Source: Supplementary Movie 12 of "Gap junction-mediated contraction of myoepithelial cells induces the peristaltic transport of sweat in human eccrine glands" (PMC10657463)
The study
The authors isolate eccrine glands from fresh human skin, stain them alive and film the coiled portion by 3D confocal microscopy, to test whether and how it moves when given pilocarpine, a cholinergic drug that mimics the nerve signal for sweating.

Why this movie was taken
It tests the role of actin. The secretory duct was treated with 10 µM cytochalasin D, an inhibitor of actin polymerization, 30 min before pilocarpine (10 mM). Nuclei are stained with Hoechst 33342. Left, apparently the original nuclear image in grey; right, the same field as a colour comparison, with the starting image in green and the current image in magenta, so overlap is white and displaced nuclei show separate green and magenta. The printed clock (min:s) runs from 00:30 to 31:00; the true frame interval is unsure (30 or 40 s). Pilocarpine is added during recording, probably at 10 min, but this is not marked in the frames seen. Scale not given.

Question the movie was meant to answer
With actin polymerization inhibited, do the nuclei of the duct change position after pilocarpine, and if so when, where and how far?

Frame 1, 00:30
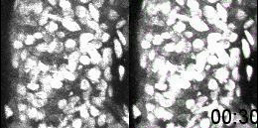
This is the coiled secretory part of a human eccrine gland, a tubule in which clear and dark secretory cells surround a narrow lumen, with spindle-shaped myoepithelial cells lying between them and the basement membrane. In the body, acetylcholine from sympathetic nerves acts on muscarinic receptors and raises cell calcium. The secretory cells then move chloride, sodium and water into the lumen, while the myoepithelial cells contract through actin and myosin. Pilocarpine stands in for the nerve. Cytochalasin D caps growing actin filament ends and blocks polymerization, so the test is whether drug-evoked movement needs an intact, renewable actin network.

Hoechst shows only nuclei, which serve here as position markers for cells whose borders, actin and lumen are unseen. Rounded to oval nuclei crowd the tubule and are probably mostly secretory; some elongated ones among them may be myoepithelial. The slender nuclei set apart along one flank probably belong to surrounding connective-tissue cells, though nuclear shape alone cannot settle this.

The gland is in its inhibited, unstimulated baseline, apparently before pilocarpine. Current and starting nuclei overlap almost completely, as expected so close to the reference time; this does not yet show that cytochalasin D prevents movement. The tubule keeps its dense, coherent arrangement despite pretreatment.

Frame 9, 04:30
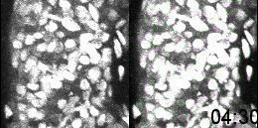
The unstimulated gland holds still: over these four minutes, nuclei within the tubule and the slender ones outside its flank keep their positions and shapes, and current and starting images still coincide. The faint mismatches at some nuclear edges and in the dim tissue come and go without a shared direction, so they look like noise rather than contraction or swelling.

The tubule therefore shows no spontaneous squeezing and no progressive loosening after more than half an hour in cytochalasin D. Its architecture probably rests on supports that do not need ongoing actin polymerization, such as keratin filaments, desmosomes and the basement membrane, together with any surviving stable actin; none of these is labelled here.

With pilocarpine apparently still to come, this stillness says nothing yet about whether the inhibitor blocks the response. It does set a steady baseline, against which a later coordinated shift of nuclei would stand out.

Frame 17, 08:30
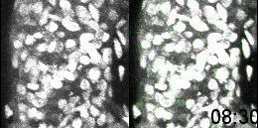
The gland stays at rest through this interval, which by the probable schedule is the last stretch before pilocarpine. The tightly packed nuclei on the flank nearest the slender outside nuclei keep the same neighbours, spacing and outlines, and those outside nuclei also hold their places. Neither the myoepithelium nor the secretory epithelium is producing a deformation large enough to carry nuclei with it.

The starting image now slightly outweighs the current one, as a faint rim at many nuclear edges and in the dim tissue. Because the rim has no consistent direction and the nuclei have not moved, it most likely reflects modest Hoechst fading or a tiny focus change, not tubule shrinkage.

About eight minutes of stillness strengthens the baseline: cytochalasin D is not causing visible collapse or slow drift here. Whether it suppresses the cholinergic response remains untested, since an unstimulated gland may be still with or without the inhibitor.

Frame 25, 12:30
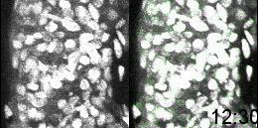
The gland does not visibly contract across the probable moment of pilocarpine addition. From 08:30 through 10:00 to 12:30, the crowded nuclei along the tubule flank keep their neighbours and spacing, and the slender nuclei outside also stay put. Faint mismatches at nuclear edges flicker without a shared direction, and the slight excess of the starting image persists, still best explained by dimming or a small focus change.

If the drug arrived at 10 min, about two and a half minutes have passed. In isolated sweat glands, muscarinic calcium signals and myoepithelial contraction can begin within seconds to minutes, so the stillness now begins to fit a block: calcium may rise while the weakened actin network fails to transmit myosin force. Slow drug penetration or an unresponsive gland could look the same, and Hoechst reports neither calcium nor secretion, so fluid transport could be proceeding unseen.

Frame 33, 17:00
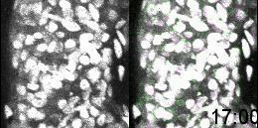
The inhibited gland still does not contract, now about seven minutes after pilocarpine if the drug arrived at 10 min. Nuclei along the crowded flank keep their neighbours, spacing and outlines through 17:00, and the slender nuclei outside hold their places. Neither shortening nor squeezing of the tubule is visible. A merely slow start becomes less likely, which fits myoepithelial cells that cannot transmit force through a disrupted actin network. An unresponsive gland remains possible, since Hoechst reports no receptor or calcium signal.

Nuclear brightness changes course instead. Dim nuclei sink to about 5% below their starting level by 13:30 to 15:00, then recover almost to it by 17:00, inside and outside the tubule alike. A few now exceed it, while the tissue between nuclei stays slightly dimmer than at the start. This reversal weakens my earlier suggestion of steady Hoechst fading; a small focus change, or a little more dye binding in nuclei, explains it better. Because outside nuclei share the recovery, secretory-cell volume change is not needed to explain it.

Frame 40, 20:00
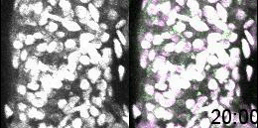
The inhibited gland still shows no contraction, about ten minutes after pilocarpine if it arrived at 10 min. Nuclei in the crowded flank keep their neighbours and spacing through 20:00, and the slender nuclei outside hold their places, so the tubule neither narrows nor shortens in this plane. This continues to fit myoepithelial cells unable to turn a cholinergic signal into force without an intact actin network, though responsiveness itself is untested here.

What does change is brightness. From about 18:00 most dim nuclei pass their starting level, reaching some 6% above it by 20:00; several become better defined, including a faint round nucleus in a dim gap of the tubule. The slender outside nuclei brighten too, while the tissue between nuclei does not. A gain shared by nuclei inside and outside the gland points to more bound Hoechst or a common focus change, rather than secretory-cell volume change. A few small patches lose signal, so dye uptake alone does not explain everything and some depth shift is likely. Because the brightest nuclei are saturated, subtle changes within them would be hidden.

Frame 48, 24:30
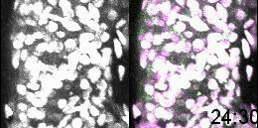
The inhibited gland still makes no visible contraction, about 14 minutes after pilocarpine if it arrived at 10 min. Through 24:30, the crowded nuclei keep their neighbours and spacing, and the gap to the slender nuclei outside neither widens nor closes. A delayed squeeze is now less likely, consistent with myoepithelial cells lacking the actin network needed to pull on the tubule, though the gland's responsiveness is still unproven.

The slow brightening continues across the whole tubule. Dim nuclei rise from about 6% to 16% above their starting level, most along the flank opposite the slender nuclei (about 19%), but also on the near flank (about 13%) and in the slender nuclei themselves. This gradual rise is unlike a contraction pulse, and because cells outside the gland share it, it is not a specifically secretory response. Continuing Hoechst binding or a common focus change could lift all nuclei, and a small tilt could add the extra gain on one flank. This single plane cannot separate them, so the stillness shown is lateral only.

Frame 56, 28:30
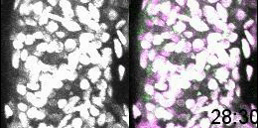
The inhibited gland still does not contract, now about 18 minutes after pilocarpine if it arrived at 10 min. Through 28:30 the crowded nuclei keep their neighbours and spacing, and the slender nuclei outside stay put. No late squeeze or slow lateral creep appears, as expected if myoepithelial cells cannot pull on the tubule without a working actin network. Nuclei also show no obvious shrinkage or fragmentation, so widespread cell death is not an evident reason for the stillness, although saturation hides chromatin detail and intact nuclei do not prove responsiveness.

The nuclear brightening has levelled off at roughly 16% above the start. The faint round nucleus in the dim gap keeps the outline it had gained by 20:00, while a small bright body nearby still favours the starting image. Such opposite departures between close neighbours suggest a small depth shift on top of the general gain. Stage drift or slight tissue relaxation could cause that shift, and any contribution from secretory-cell volume change remains a guess.

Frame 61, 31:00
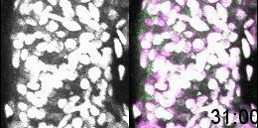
The inhibited gland ends the recording without a visible contraction, about 21 minutes after pilocarpine if it arrived at 10 min. Between 28:30 and 31:00 the crowded nuclei keep their neighbours and spacing, and the gap to the slender outside nuclei stays the same. The brightness difference from the start persists but no longer clearly grows.

Across the movie, then, no coordinated lateral displacement of nuclei follows the probable drug addition: local shifts are typically a few hundredths of a nuclear width and nowhere more than about a tenth. In the paper's control movie, pilocarpine without inhibitor displaces many nuclei by about a third of their width by 04:00 on its clock, so the contrast is large. The likely explanation is that myosin in the myoepithelial cells lacks an intact actin network to pull on; in smooth muscle, cytochalasin D blocks contraction without reducing calcium-dependent myosin phosphorylation (PMC11007923). Cytochalasin D reaches actin in every cell, however, so this stillness alone cannot assign the movement to the myoepithelium. The control is a different gland, so this one's own responsiveness is unproven, and secretion may have continued unseen.

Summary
In the sweat gland's secretory coil, cholinergic signals act on muscarinic receptors and raise cell calcium. Secretory cells then move salt and water into the lumen, while myoepithelial cells beneath them contract by myosin pulling on actin. Here cytochalasin D blocked actin polymerization before pilocarpine, and Hoechst-stained nuclei reported only cell position.

From 00:30 to 08:30 the unstimulated tubule held still, its crowded nuclei keeping their neighbours and spacing. Across the probable drug addition at 10 min and on to 31:00 it made no squeeze, shortening or recoil. What changed was brightness: nuclei dimmed by about 5% up to 13:30 to 15:00, then brightened in place, passed their starting level near 18:00 and levelled off about 16% above it from 24:30. Nuclei outside the gland brightened too, so this is not a specifically glandular response. The gland kept its architecture despite the inhibitor, probably through junctions, keratin, basement membrane and surviving actin. The stillness fits myoepithelial cells unable to transmit force, but calcium, actin and secretion were not recorded.

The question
No coordinated lateral movement of nuclei follows the probable pilocarpine addition. Apart from whole-field jitter well below one nuclear width, local shifts from the start are typically a few hundredths of a nuclear width, and at most about a tenth, at 31:00; without a scale I cannot give micrometres. The coloured edges at 24:30 and 31:00 mark mainly brightness or depth change, although a very small displacement of the brightened flank cannot be excluded.

The paper's control movie shows what is missing: with pilocarpine and no inhibitor, many nuclei move by about a third of their width by 04:00 on that clock, the most displaced by about three-quarters, and they do not return by 24:00. The contrast supports a block by cytochalasin D. The answer is therefore clear for this plane, but axial movement and brief twitches between frames could be missed, addition time is unmarked, and the control is a different gland.

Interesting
First, nuclei brighten between 15:00 and 24:30, by about 20% on the flank opposite the slender nuclei, 14% on the near flank and 15 to 18% in the slender nuclei outside, while patches of haze beyond the opposite flank still favour the starting image. More bound Hoechst or a common focus change could lift all nuclei, with a small tilt adding the gradient. In the paper's atropine movie nuclei fade slightly instead, so brightening is not a fixed feature of the assay. My confidence is high in the brightening, low in its cause. Z-stacks with fixed beads, a membrane dye and a vehicle control would separate these.

Second, elongated nuclei lie in two arrangements: some along the tubule flanks, nearly parallel to its axis, and others crossing the crowded tubule obliquely. In human glands, myoepithelial cells run lengthwise along the secretory tubule (PMC5479532), so the flank nuclei are the better candidates, and contraction of such cells would tend to shorten the tubule. My confidence is moderate, since secretory nuclei can look elongated where they overlap. Staining for smooth-muscle actin and keratin 14 would test it.

Third, slender nuclei outside lie roughly along the tubule and stay fixed. Blood vessels run parallel to sweat gland tubules in human skin (PMC5479532), so these may be endothelial cells or pericytes, or else fibroblasts in a sheath that anchors the gland. Identity is uncertain. PDGFRα, CD31 and NG2 staining would identify them; gentle collagenase treatment would test anchoring.

